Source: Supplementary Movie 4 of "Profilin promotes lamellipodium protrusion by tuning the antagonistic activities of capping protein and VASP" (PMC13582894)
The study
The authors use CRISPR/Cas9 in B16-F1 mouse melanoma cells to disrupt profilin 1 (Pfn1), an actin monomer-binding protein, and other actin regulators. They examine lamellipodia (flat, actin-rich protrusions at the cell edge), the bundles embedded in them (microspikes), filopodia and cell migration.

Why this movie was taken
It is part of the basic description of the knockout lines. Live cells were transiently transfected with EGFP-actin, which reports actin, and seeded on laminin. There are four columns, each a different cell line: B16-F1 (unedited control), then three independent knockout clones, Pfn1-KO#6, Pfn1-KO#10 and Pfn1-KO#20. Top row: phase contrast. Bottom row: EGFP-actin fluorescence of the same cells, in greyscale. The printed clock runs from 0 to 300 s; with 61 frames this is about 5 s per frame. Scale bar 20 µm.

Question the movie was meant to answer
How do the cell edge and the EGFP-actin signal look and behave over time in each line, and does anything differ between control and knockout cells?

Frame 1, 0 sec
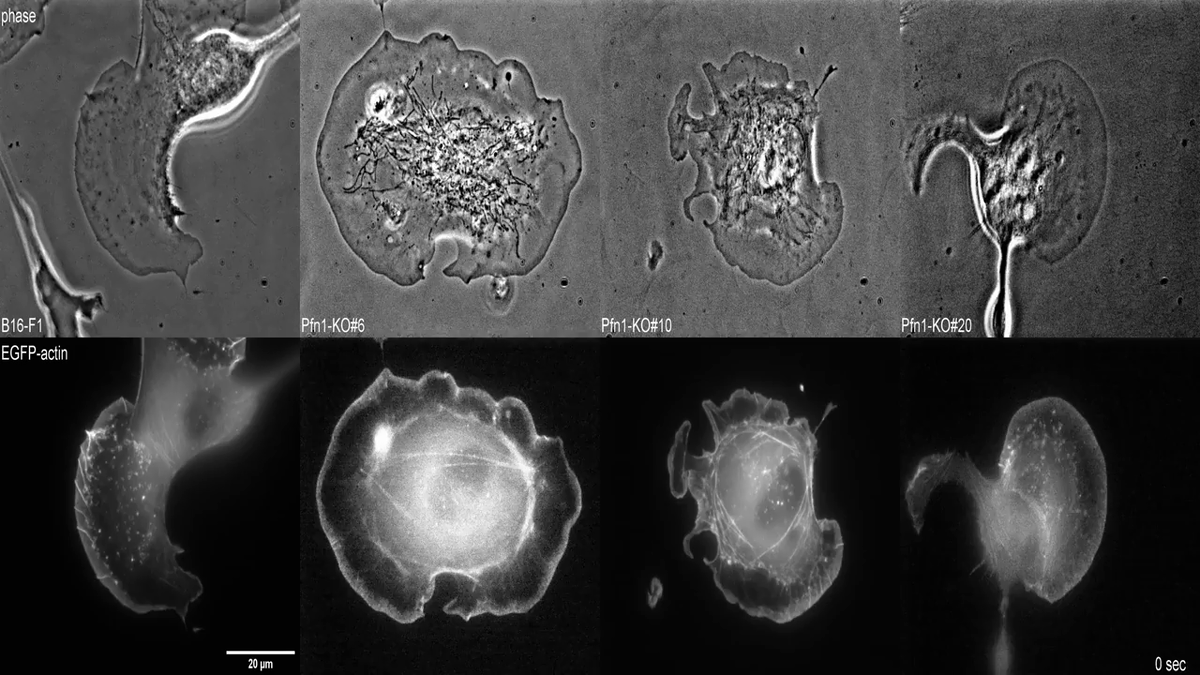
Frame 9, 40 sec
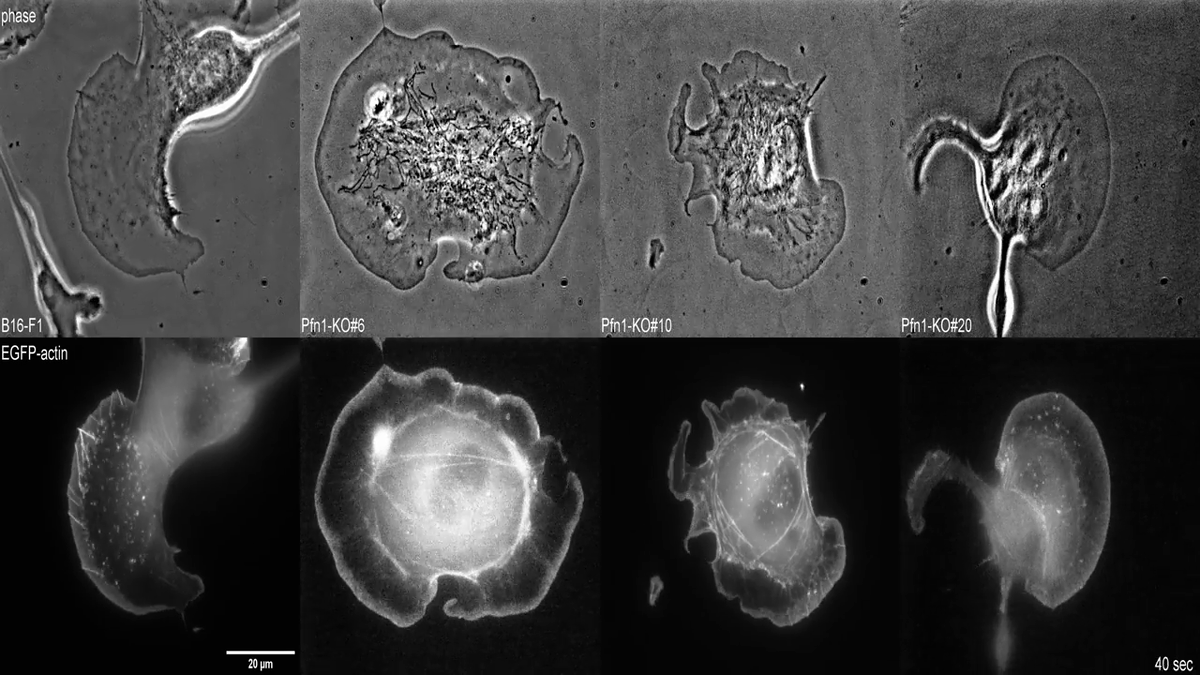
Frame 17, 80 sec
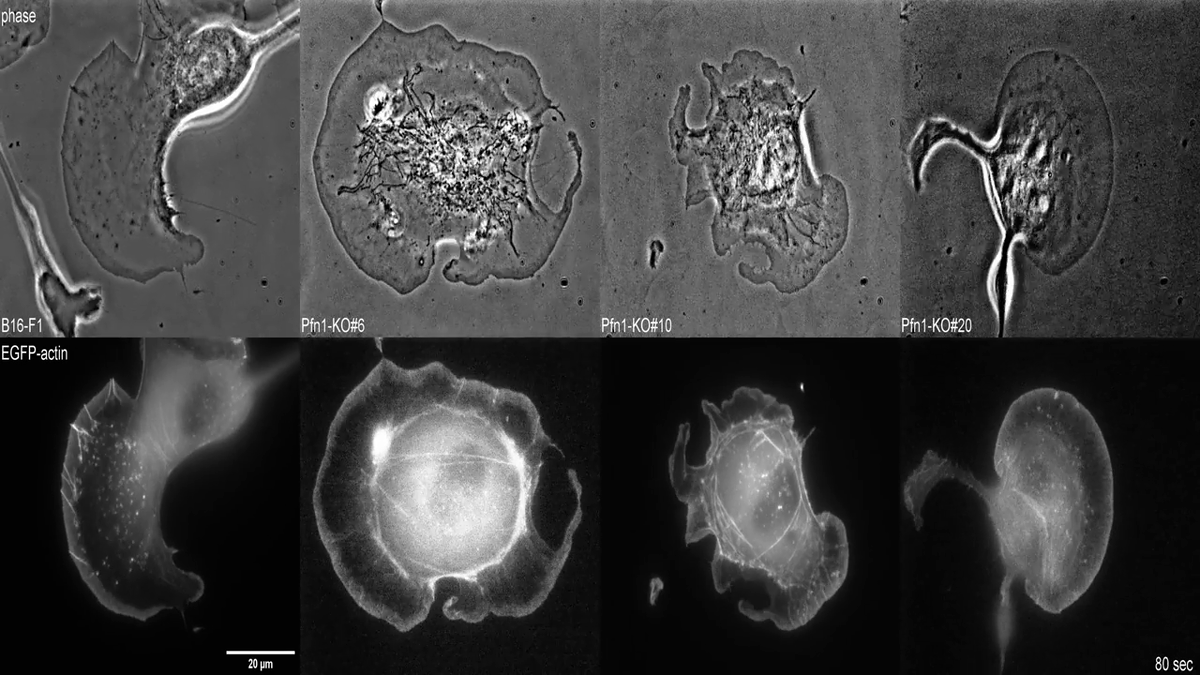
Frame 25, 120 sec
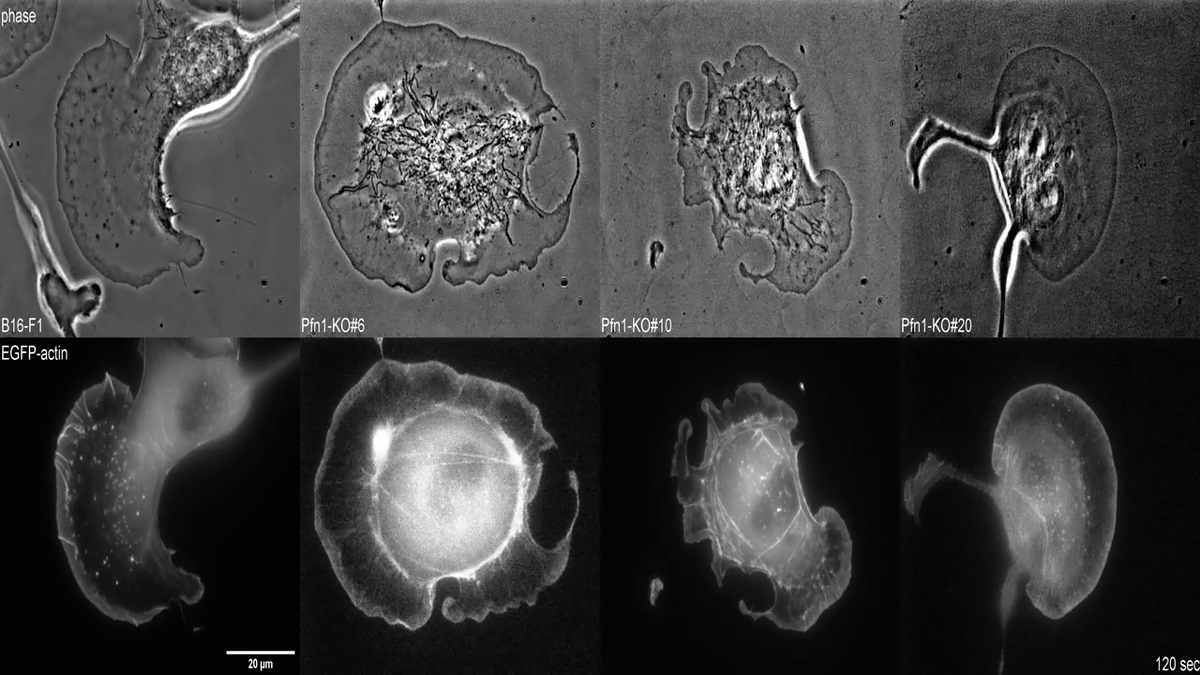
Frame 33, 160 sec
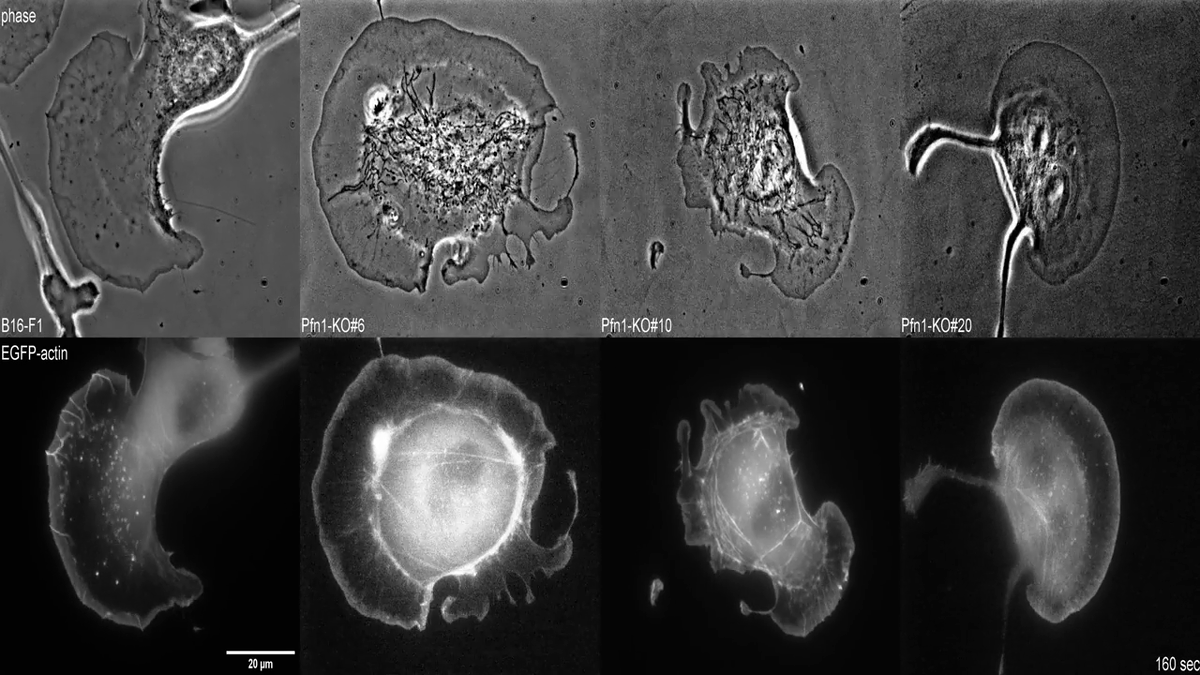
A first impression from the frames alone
Sheets open as windows behind a surviving rim, resembling cellular dewetting. Frames: in both cells the cleared area comes to lie inside a strip of former edge that stays put (KO#6 about 50-100 s after an initial notch; KO#10 from 75-80 s). The openings become rounded, and KO#10's hole has an actin-containing outline by about 110-150 s. Ordinary retraction would withdraw the outer edge first. Established knowledge: very thin, spread cells can open transcellular holes, with tension driving the opening and membrane curvature or actin cables limiting it. Inference: these sheets may fail by a similar dewetting process, with the rim more strongly adhered or cohesive than the interior. Whether Pfn1 loss favours this is unknown; KO#20 shows no such opening.

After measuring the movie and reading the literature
Edge tears leave a surviving cell rim
In three of six profilin-lacking melanoma cells examined, the thin sheet broke inward from a notch in its edge and rounded up into a bay behind a surviving strip of old edge; no enclosed hole was shown, and a link to profilin loss cannot be judged.

First, what cannot be claimed: no enclosed hole was demonstrated, no adhesion, tension or membrane marker exists here, and the numbers do not support a profilin link.

What is seen is still distinctive. In 3 of 6 main knockout cells in Movies 3 and 4 (KO#6 twice, KO#10 once), and in 0 of 2 control cells, thin peripheral sheet clears while pieces of the former edge stay in place (negatives 19, 36, 37, 42). By chance alone, controls would both be negative about 36% of the time. KO#20 shows none in two cells, although it is the clone that protrudes slowest (Supplementary Fig. 6).

'Window' is misleading. In KO#6 the edge itself breaks at about 25 s and the gap runs inward behind a free-ended rim, growing from 3 to 195 µm² over frames 5-14 and levelling near 310 µm². In KO#10 an open notch is present from frame 10; the sheet behind it then clears in one 5-s step, 9 to 65 µm², with a ragged margin that is smooth a frame or two later. Three or more further KO#6 bays begin as outer serrations, and the Movie 3 cell begins with an edge notch and leaves feet on tethers. This meets most of the reader's own refutation condition; KO#10 was too quick to exclude a brief interior rupture.

After opening, the margin gains actin in both measured bays: 47 to 76 in KO#10 and 46 to 69 in KO#6, while KO#10's sheet beyond stays near 46-49. This resembles the cable that limits endothelial tunnels (PMC5490010), but concave retracting edges also bear actin, so it does not single out dewetting.

A weak edge may set the site. Failing edge was dimmer than its neighbour at the KO#6 flank (67 v 125) and KO#10 (60 v 75-80), but brighter at the KO#6 lower edge (75 v 54). I therefore drop it as a general rule.

The best reading is edge-initiated tearing or retraction between retained attachments. That description is about 0.85 likely; mechanical, tension-driven failure as its cause is an inference, about 0.6. The source paper calls these dynamics largely normal and I found no mention of tearing in the passages and two supplementary figures examined; its main figures were unavailable. A deciding test is imaging at 1 s or faster with membrane and paxillin markers, and blind counts in matched control, knockout and rescued cells.

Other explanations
1. True hole nucleated inside the sheet (strict cellular dewetting), joining the edge later. For: rounding, slowing, actin outline, KO#10's one-interval opening. Against: 0 enclosed holes demonstrated; all resolved onsets are at the outer edge. About 0.10, mostly for KO#10.
2. Ordinary active retraction between retained adhesions, no mechanical failure of the sheet. For: gradual Movie 3 event leaving feet on tethers; the KO#6 lower edge later retracts entirely. Against: abrupt KO#10 clearing; wide strip outlives the sheet behind it. About 0.28; continuous with the best explanation.
3. Imaging artefact. Against: phase and fluorescence agree, no splice or focus jump. About 0.02.
Pfn1 link, separate: 3 of 6 knockout v 0 of 2 control, one-sided exact probability 10/28 = 0.36, so no evidence. Against: KO#20 shows none in 2 cells although it protrudes slowest and is most multinucleate (Supplementary Figs. 5, 6); cell shape and state are unmatched; no rescue.

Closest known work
PMC5490010 (opened in passages) is nearest: tension-driven enclosed holes in toxin-treated endothelial cells, slowing growth, actin cable around the hole, called cellular dewetting. Same: rounding, slowing, actin outline. Differs: here bays start at the edge and stay open in untreated melanoma cells. What is left as new is only the setting: rim-sparing edge tears in a few B16-F1 Pfn1-KO cells. PMC8185649 (opened): WAVE at sealing holes; no sealing here. PMC10482382 (opening of abstract only): actin cables at concave fronts. PMC10959525 (opening of abstract only): caveolin-1 limits tunnel expansion. PMC7239657 (keyword look, no match): Ena/VASP loss in B16-F1. Searches on lamellipodial tearing gave no direct report, but they cover only titles and abstracts. Concave arcs and tethers on retraction are established knowledge.

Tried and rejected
Fixed-threshold enclosed-hole detection: flagged holes where phase shows an open gap and missed KO#10's opening; rejected. First KO#10 hole-versus-ring values were empty because the background box was outside the image; redone in a check. Weak edge actin as a general predictor of the failing site: reversed at the KO#6 lower edge, dropped as a general claim. The 4-px band around the KO#6 frame-14 hole fell from 69 to 45, then rose to 54; it does not follow the moving margin, so margin profiles were used instead. Splice or focus jump: rejected. A check crop missed the cell; repeated in a check. Not done: quantitative dewetting fit (opening too fast, mouth open).

